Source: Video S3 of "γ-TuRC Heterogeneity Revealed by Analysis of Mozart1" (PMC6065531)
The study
Mzt1 is a small protein known from other species as a component of γ-tubulin ring complexes, which nucleate microtubules. The authors delete most of the mzt1 coding sequence in Drosophila melanogaster and examine the mutants, including male germ cells and fertility at different ages.

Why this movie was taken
It compares sperm from three kinds of male, in the male and in females mated with such males. Nine phase-contrast panels, no fluorescent marker. Rows: top (A-C), 5-week-old wild-type male; middle (D-F), 3-day-old mzt1 mutant male; bottom (G-I), 5-week-old mzt1 mutant male. Columns: left (A, D, G), male seminal vesicles; centre (B, E, H), seminal receptacles of mated females; right (C, F, I), spermathecae of mated females. Receptacles and spermathecae are female sperm-storage organs. For the male samples, testes with seminal vesicles were dissected in PBS, cut at their junction and gently squashed under a coverslip. Images 0.25 s apart, played at 8 frames per second. No clock or scale bar.

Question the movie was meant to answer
Are sperm present and do they move in each organ, and does this differ with the male's genotype and age?

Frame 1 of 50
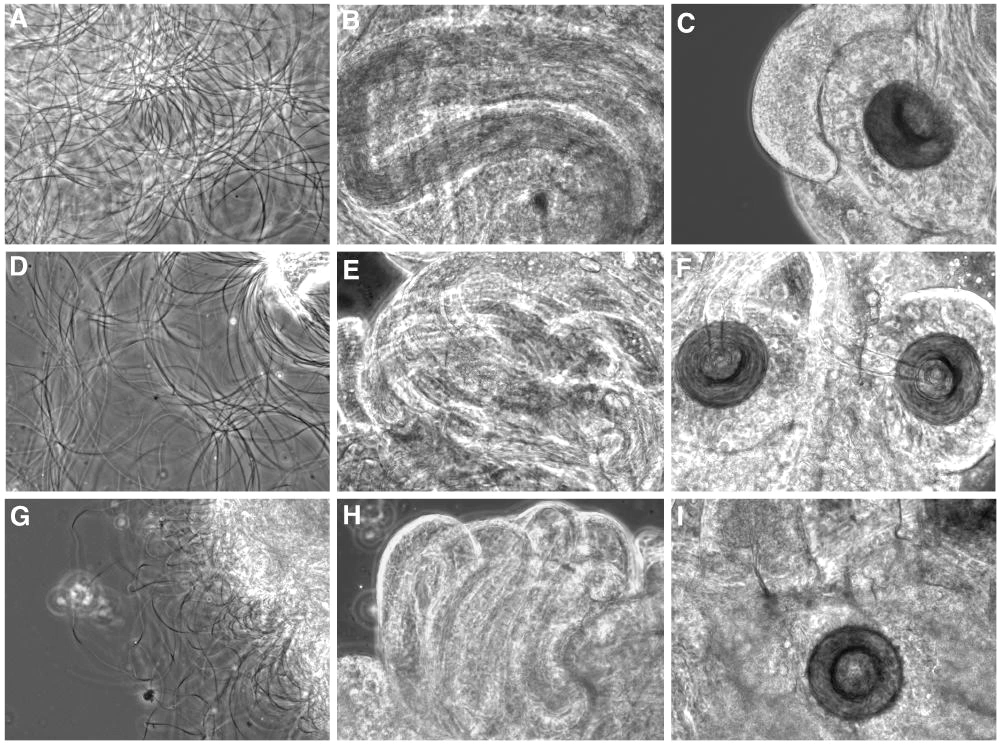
The system is sperm storage, first in the male and then in the mated female. A Drosophila sperm is nearly 2 mm long and almost all flagellum, an axoneme running beside mitochondrial derivatives. Finished sperm leave the testis for the seminal vesicle, and after mating they are stored in the female's coiled tubular seminal receptacle and in her paired spermathecae, capsules lined with dark cuticle. Bending driven by axonemal dynein normally helps sperm enter and leave these stores. Mzt1 belongs to complexes that nucleate microtubules, so the comparison asks whether males lacking it make, keep and transfer motile sperm, and whether age matters.

Sperm are present in the old wild-type and young mutant vesicle samples, spilling out as long, smooth, overlapping arcs (A, D). In the old mutant sample (G), filaments fringe the squashed tissue but look shorter and more sharply curved, perhaps because much of each remains trapped or out of focus. In the receptacles, fine parallel bundles suggest packed sperm in B and probably E, whereas H shows mainly the folded tubule, whose wall could also look striated. The dark capsules make spermathecal contents uncertain, although F shows fine curved lines. One frame cannot show whether any flagellum is beating.

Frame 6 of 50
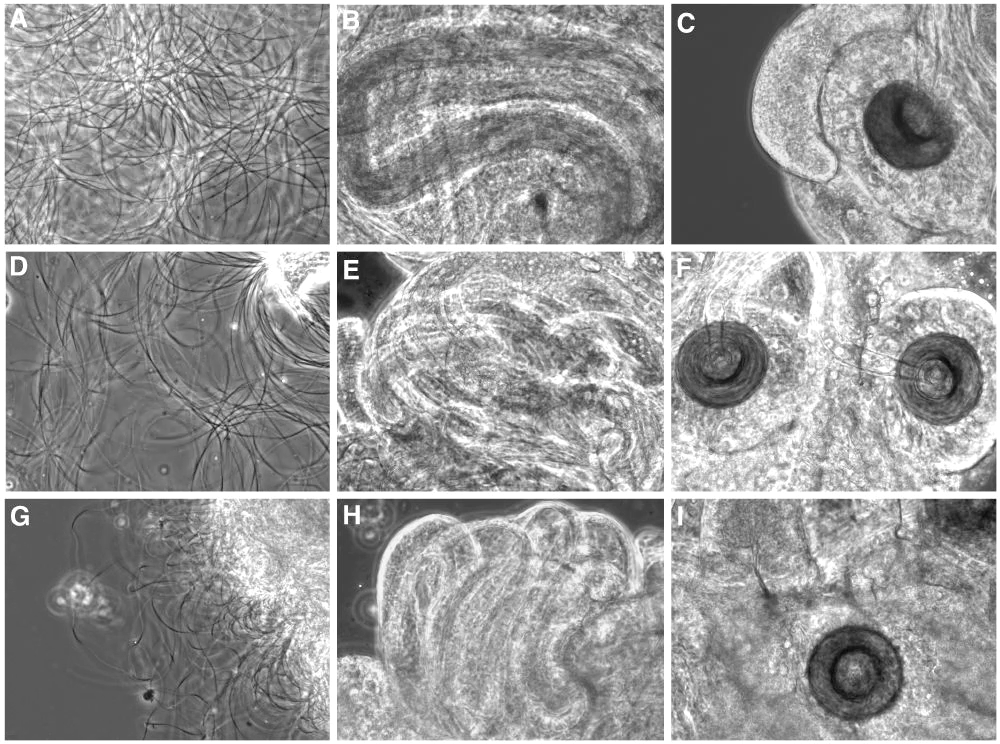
Sperm from the old wild-type and young mutant males are motile, both in the male samples and in the females that stored them. Within 1.25 s the wild-type flagella in A slide across one another and regroup. In D the free flagella also reshape and shift, while those rooted in the tissue largely hold their course. A bright particle among them barely moves, so flow alone is unlikely, and axonemal dynein is probably bending the tails. Wild-type tails beat at about 12 Hz in other work (PMC10786823), so four images per second cannot follow single beats.

Nearly all the old mutant's sperm in G keep the same curves beside stationary debris, so they are present but mostly not beating, though tangling could also restrain them. One short free tail segment slowly curls back.

In B, fine lines shift inside a receptacle whose wall stays put. In E the coiled lumen changes about ten times more than tissue beside it, so the young mutant's sperm were transferred and still move. Concentric lines in both capsules of F rearrange while the gland beside them stays fixed. C shows a weaker local shimmer, probably sperm behind dark cuticle. H and I show no internal movement.

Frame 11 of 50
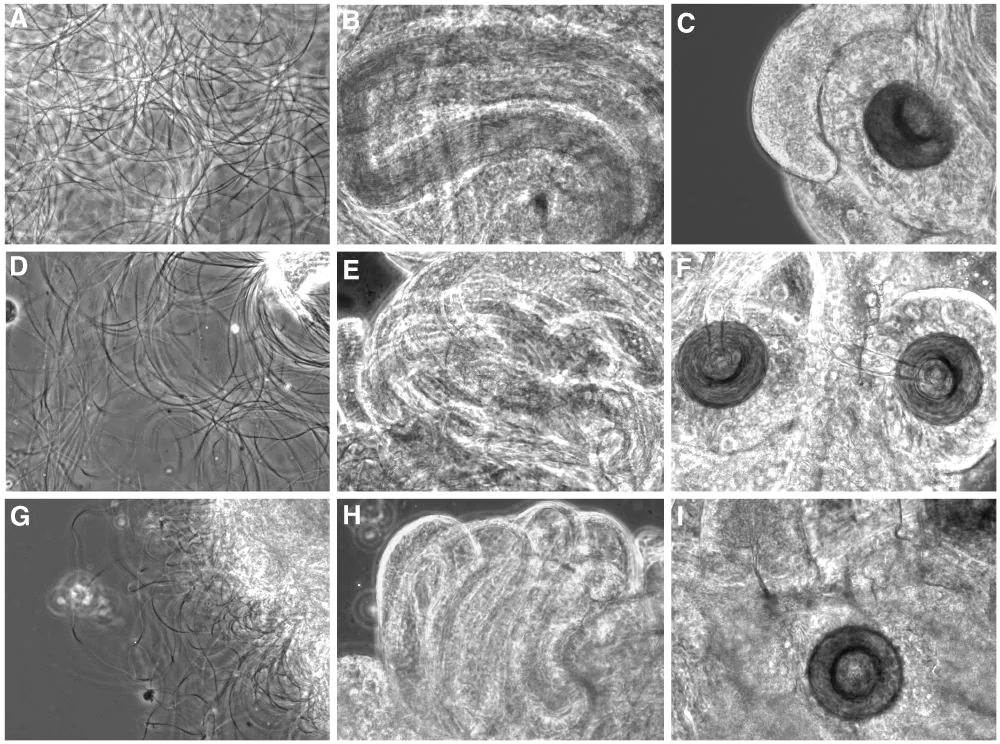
Sperm from the old wild-type and young mutant males keep moving, and the young mutant's show that movement without Mzt1 is more than a brief twitch. In D, a dense crossing of flagella away from the tissue loosens and spreads over 1.25 s and nearby arcs change curvature, while the bundle rooted in the tissue holds its course. A round body edges into view on the far side, yet the bright particle shifts little; local stirring by sperm or weak flow could explain this, but uniform drift could not.

In B, transverse dark bands stand out a little more across the lengthwise sperm. Most of this banding keeps its place, so it probably belongs to the wall or overlying tissue; the texture that changes between the bands is the moving sperm. E's lumen and the concentric lines in F's capsules also keep rearranging, so the young mutant's stored sperm are motile in both kinds of female store.

In G almost every tail still holds its curve, even the free outer segments, which strengthens the case for widespread immotility; the one active segment stays curled back. H and I remain still inside, and C shimmers faintly.

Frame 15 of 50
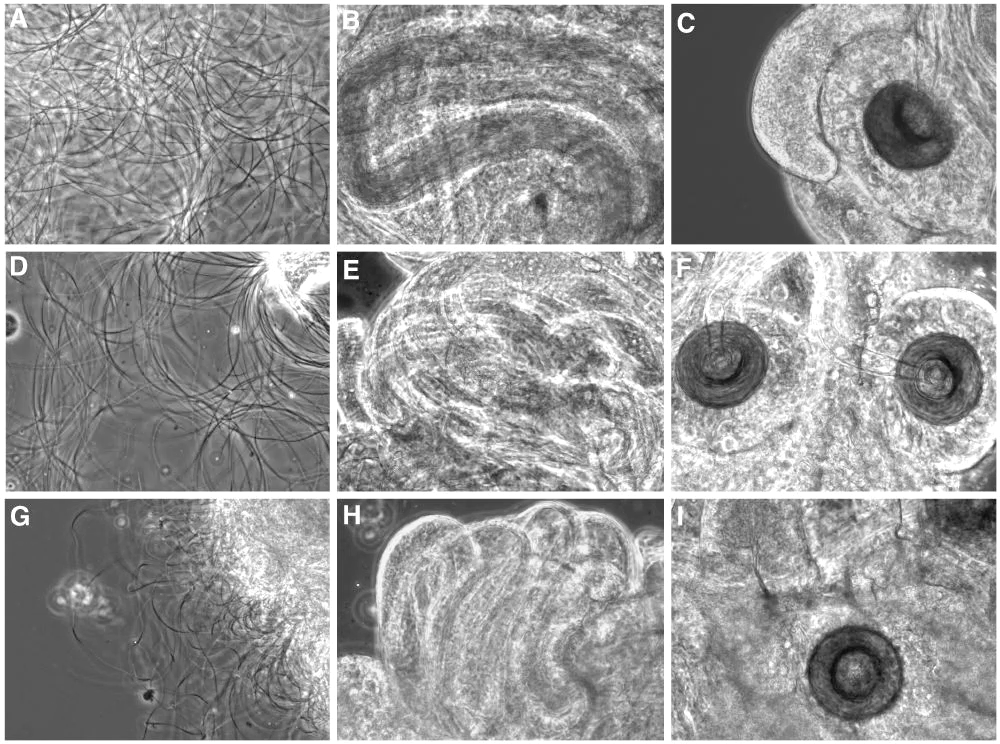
Sperm from the old wild-type and young mutant males keep rearranging over this second. In A, the whorl of flagella around a small clearing opens up and new crossings form, while a converging bundle persists nearby, probably where tails are entangled. In D, free flagella away from the tissue shift into longer, more aligned arcs. Those rooted in the tissue and the bright particle stay nearly in place, again arguing against simple drift. Axonemal doublets normally extend from the centriole's own microtubules, which may explain how the young mutant's sperm could have working axonemes without Mzt1.

In B, the transverse bands weaken slightly but keep their positions, while darker patches of sperm shift along the tube. E's lumen and F's capsules continue to shimmer beside still tissue.

One short tail segment in the old mutant's sample (G) flicks out within about a quarter of a second after curling back slowly. Its neighbours do not move, so this is probably residual motor activity in one sperm rather than flow. All the other tails keep their curves, and H and I stay still inside.

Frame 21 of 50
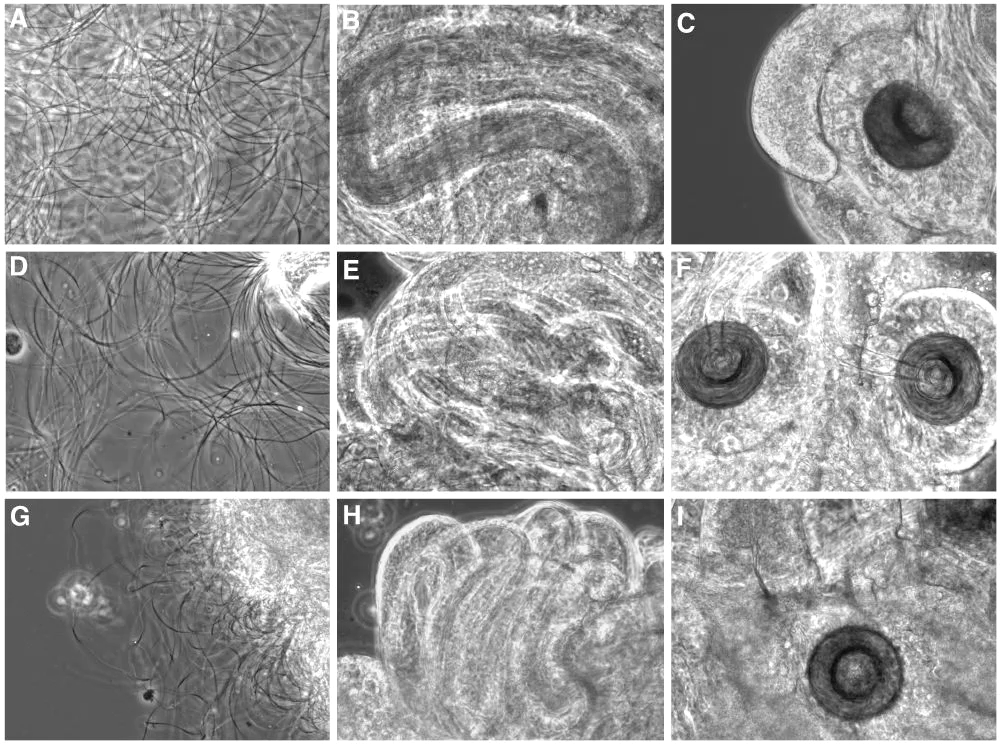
The young mutant's free sperm keep bending and sliding past one another. In D, tails that arched irregularly around the clear area now sweep in broader loops, some nearly circular, while the flagella rooted in the tissue hold their general course. Far from the tissue, the round body moves further into view and granular debris appears near it, yet the bright particle next to the tissue barely shifts. Long beating tails are probably stirring or dragging material locally, although slow flow at that side may add to the movement.

In A, the old wild-type sperm's persistent bundle loosens and a new convergence forms beside it, whereas another focus stays put. Bundles therefore seem to be temporary entanglements of active tails, some longer-lived than others.

Packed sperm keep shifting inside steady walls in B and E, and coiled sperm do so in both capsules of F, where the fine lines run around the capsule and change places without a steady rotation. In G the one active tail segment stays extended and begins to curl again; every other tail I can follow holds its curve. H and I stay still inside.

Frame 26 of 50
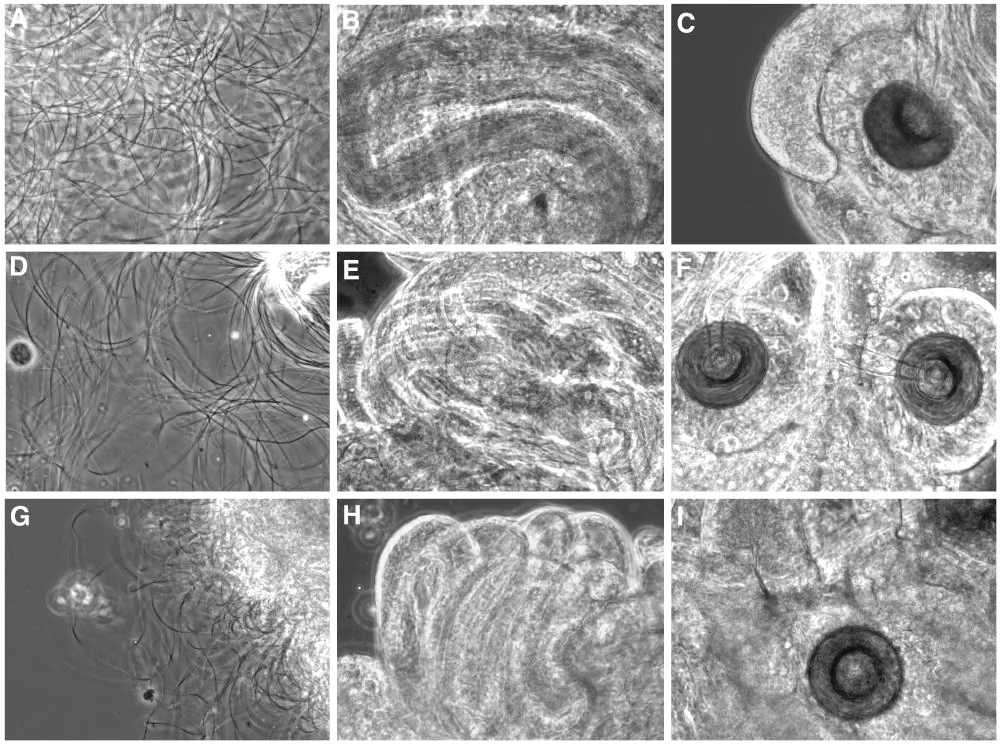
The old mutant's mate now shows movement in H, but in the receptacle rather than in any sperm. At the far side of the coiled tubule, two adjoining rounded folds start to sink inward together at about 5.75 s while nearby debris stays put, ruling out a stage shift. Circular muscle surrounds this tubule (PMC10847118) and has probably contracted, although pressure in the mount could contribute. No sperm-like streaming appears inside the folds, so organ movement here is not evidence of stored motile sperm.

In A, the focus that had held its place for several seconds disperses while neighbouring tails gather into a curved bundle, so even lasting convergences of wild-type sperm are reversible. The young mutant's tails in D widen the loops around the clear area but keep one crossing fixed. The round body advances slowly past a nearly stationary particle, fitting local stirring or flow.

Sperm in B and E and in F's capsules keep moving while the walls stay steady, which is what H lacks. In G the single active segment curls back again among motionless tails. I shows no movement in its capsule.

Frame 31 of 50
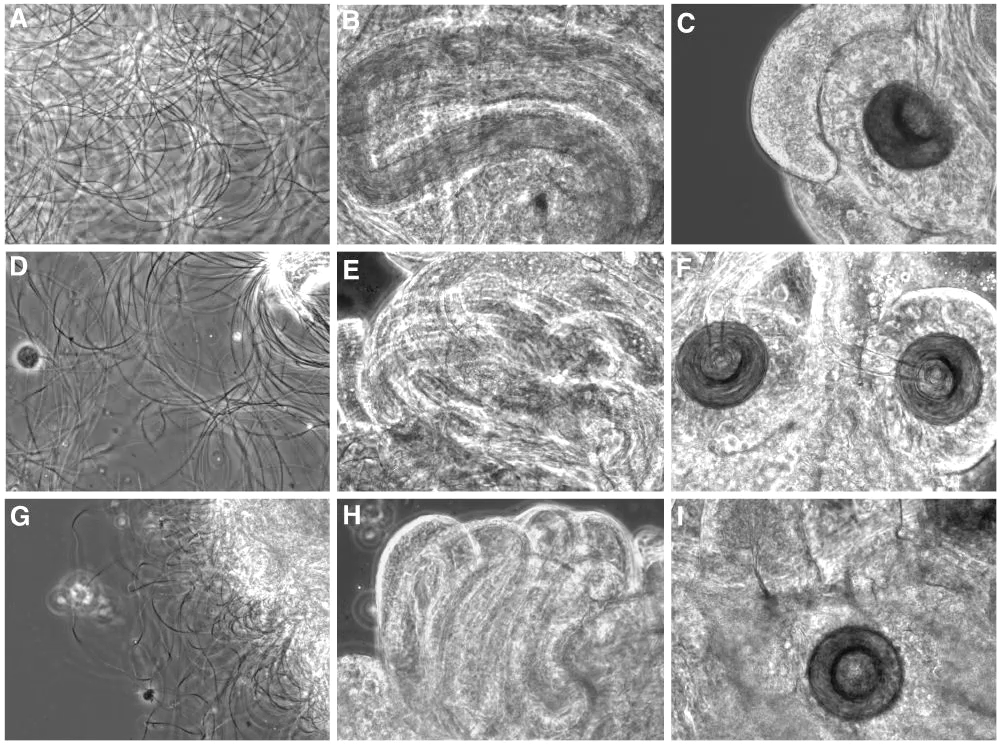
The receptacle in H relaxes, which strengthens the case that its own muscle caused the shape change. The two outer folds sink until about 6.75 s, then swell back nearly to their resting outline by 7.5 s, while nearby debris stays in place. A reversible squeeze like this fits contraction and relaxation better than steady pressure from the mount. Still nothing streams inside the folds, so this female's organ is active without showing motile sperm from the old mutant.

In A, the old wild-type tails unwind the curved bundle that had just gathered, and part of it regroups into tight convergences at either end. In D, the young mutant's tails rearrange around a crossing that still persists. The round body creeps toward the tissue while the bright particle hardly moves, so any flow is slow and local. In B, a sperm bundle in the outer limb bends into a small loop, so packed tails can fold as well as slide.

G's one active segment flicks out again at about 6.5 s, and the other tails hold their curves. Sperm in E and F's capsules keep moving; I's capsule is still.

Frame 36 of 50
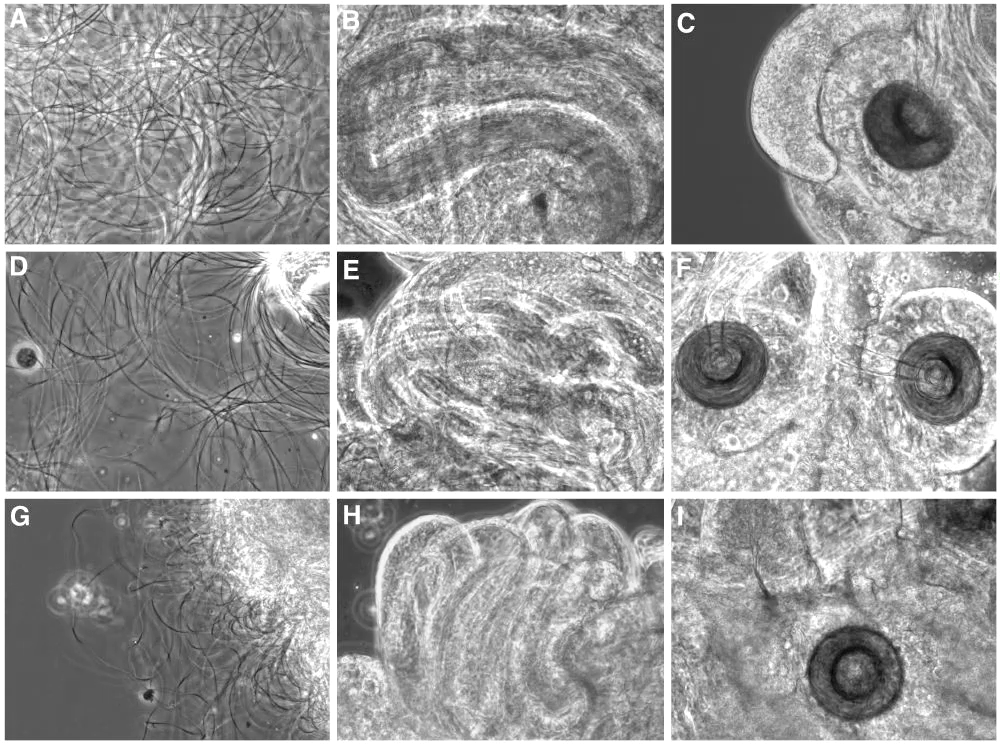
The receptacle in H squeezes again, so its wall muscle is probably contracting repeatedly. This time the movement is not shared: from about 8.25 s one outer fold bulges slightly while its neighbour sinks and the cleft between them deepens, as if contraction in one stretch pushed contents into the next. The debris outside stays put. Peristaltic contractions of the Drosophila receptacle have been described and may manage flow inside it (PMC10847118). Here no sperm stream in the folds, so the female's pumping, if that is what this is, reveals no motile sperm from the old mutant.

In A, the old wild-type tails turn their lower convergence into a broad curved sheaf around a rounder clearing, probably as neighbours align and slide together. In D, the young mutant's tails draw into a longer bundle leading to the same persistent crossing. The round body stops its advance while these tails keep rearranging, which weakens steady flow as the cause.

B's looped bundle opens into a hook, and sperm in E and F's capsules still move. G's active segment slowly curls back while the rest stay fixed, and I's capsule is still.

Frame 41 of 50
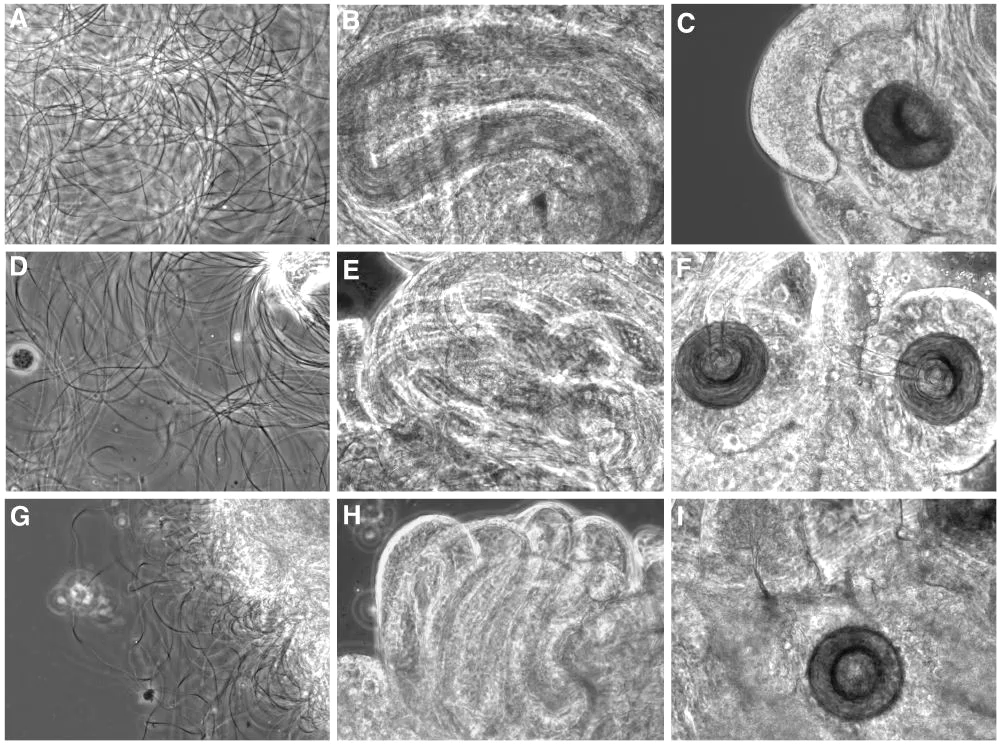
The receptacle in H holds its squeeze this time: the cleft between the two outer folds deepens further until about 9.5 s and stays deep at 10 s, whereas the earlier squeeze had relaxed within about a second. Wall muscle can probably sustain tone as well as twitch, yet still no sperm stream inside.

In D, the young mutant's tails sweep into a broad arc and gather at a second crossing while the first persists. A small bright particle beyond that crossing ends a slow, steady drift by leaving the view, so a weak current does run on that side. The particle near the tissue stays, however, and the round body edges slightly the other way, so one common current cannot account for the tails' changing curves.

In A, the old wild-type sheaf thins as tails spread across its clearing and converge at its upper end. In B, patches of packed sperm move along the tube and contrast across it sharpens briefly. Sperm in E and F's capsules keep moving. G's one active segment flicks out for a third time, at about 9.75 s, while the other tails keep their curves, and I's capsule is still.

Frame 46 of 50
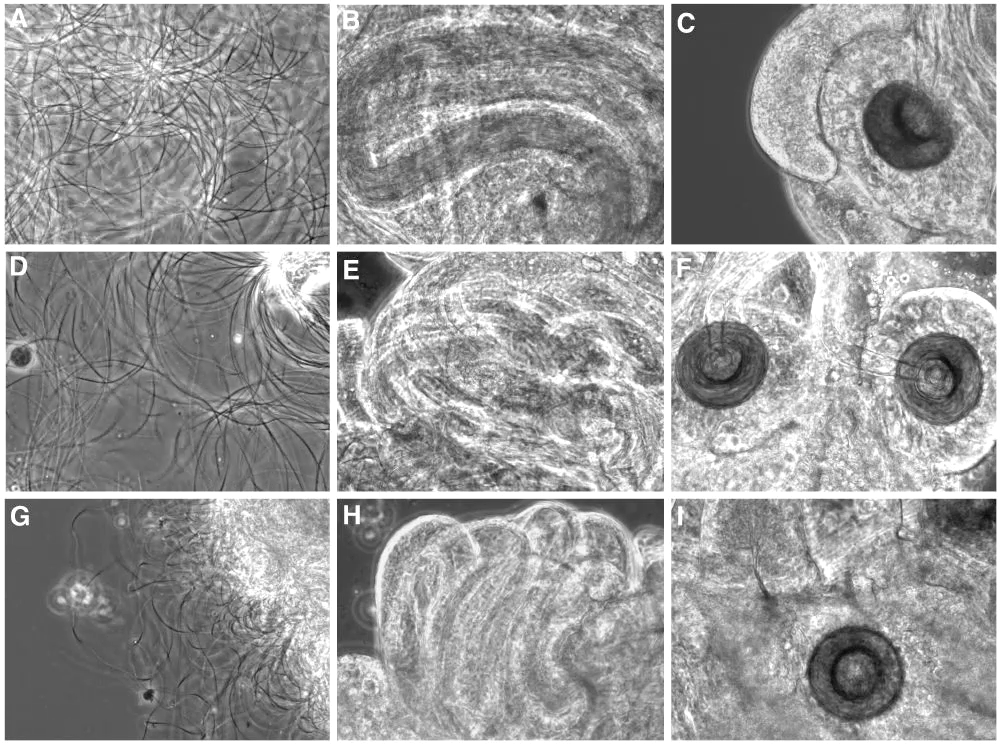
The old wild-type sperm in A gather into a bundle again. Their tails are spread loosely across the clearing at first. Over about a second they draw into a thick curved bundle along its edge, running to a tight focus beside a speck that stays put. With the surroundings fixed, active bending and sliding explain this better than flow; beating neighbours probably align when close, then slip apart.

In D, the young mutant's tails loosen where they meet the broad arc, while the crossing nearest the tissue persists, probably as an entanglement. The round body hardly moves, so the tails' rearrangement again does not need a current. In B, the brief contrast across the tube fades as the sperm keep moving, and sperm in E and F's capsules still rearrange.

The receptacle in H relaxes: the cleft between its outer folds becomes shallow again and is close to its resting depth by 11.25 s, so the held squeeze lasted roughly two seconds. Nothing streams inside. In G even the active segment now rests in its extended position, and all other tails hold their curves. I's capsule remains still.

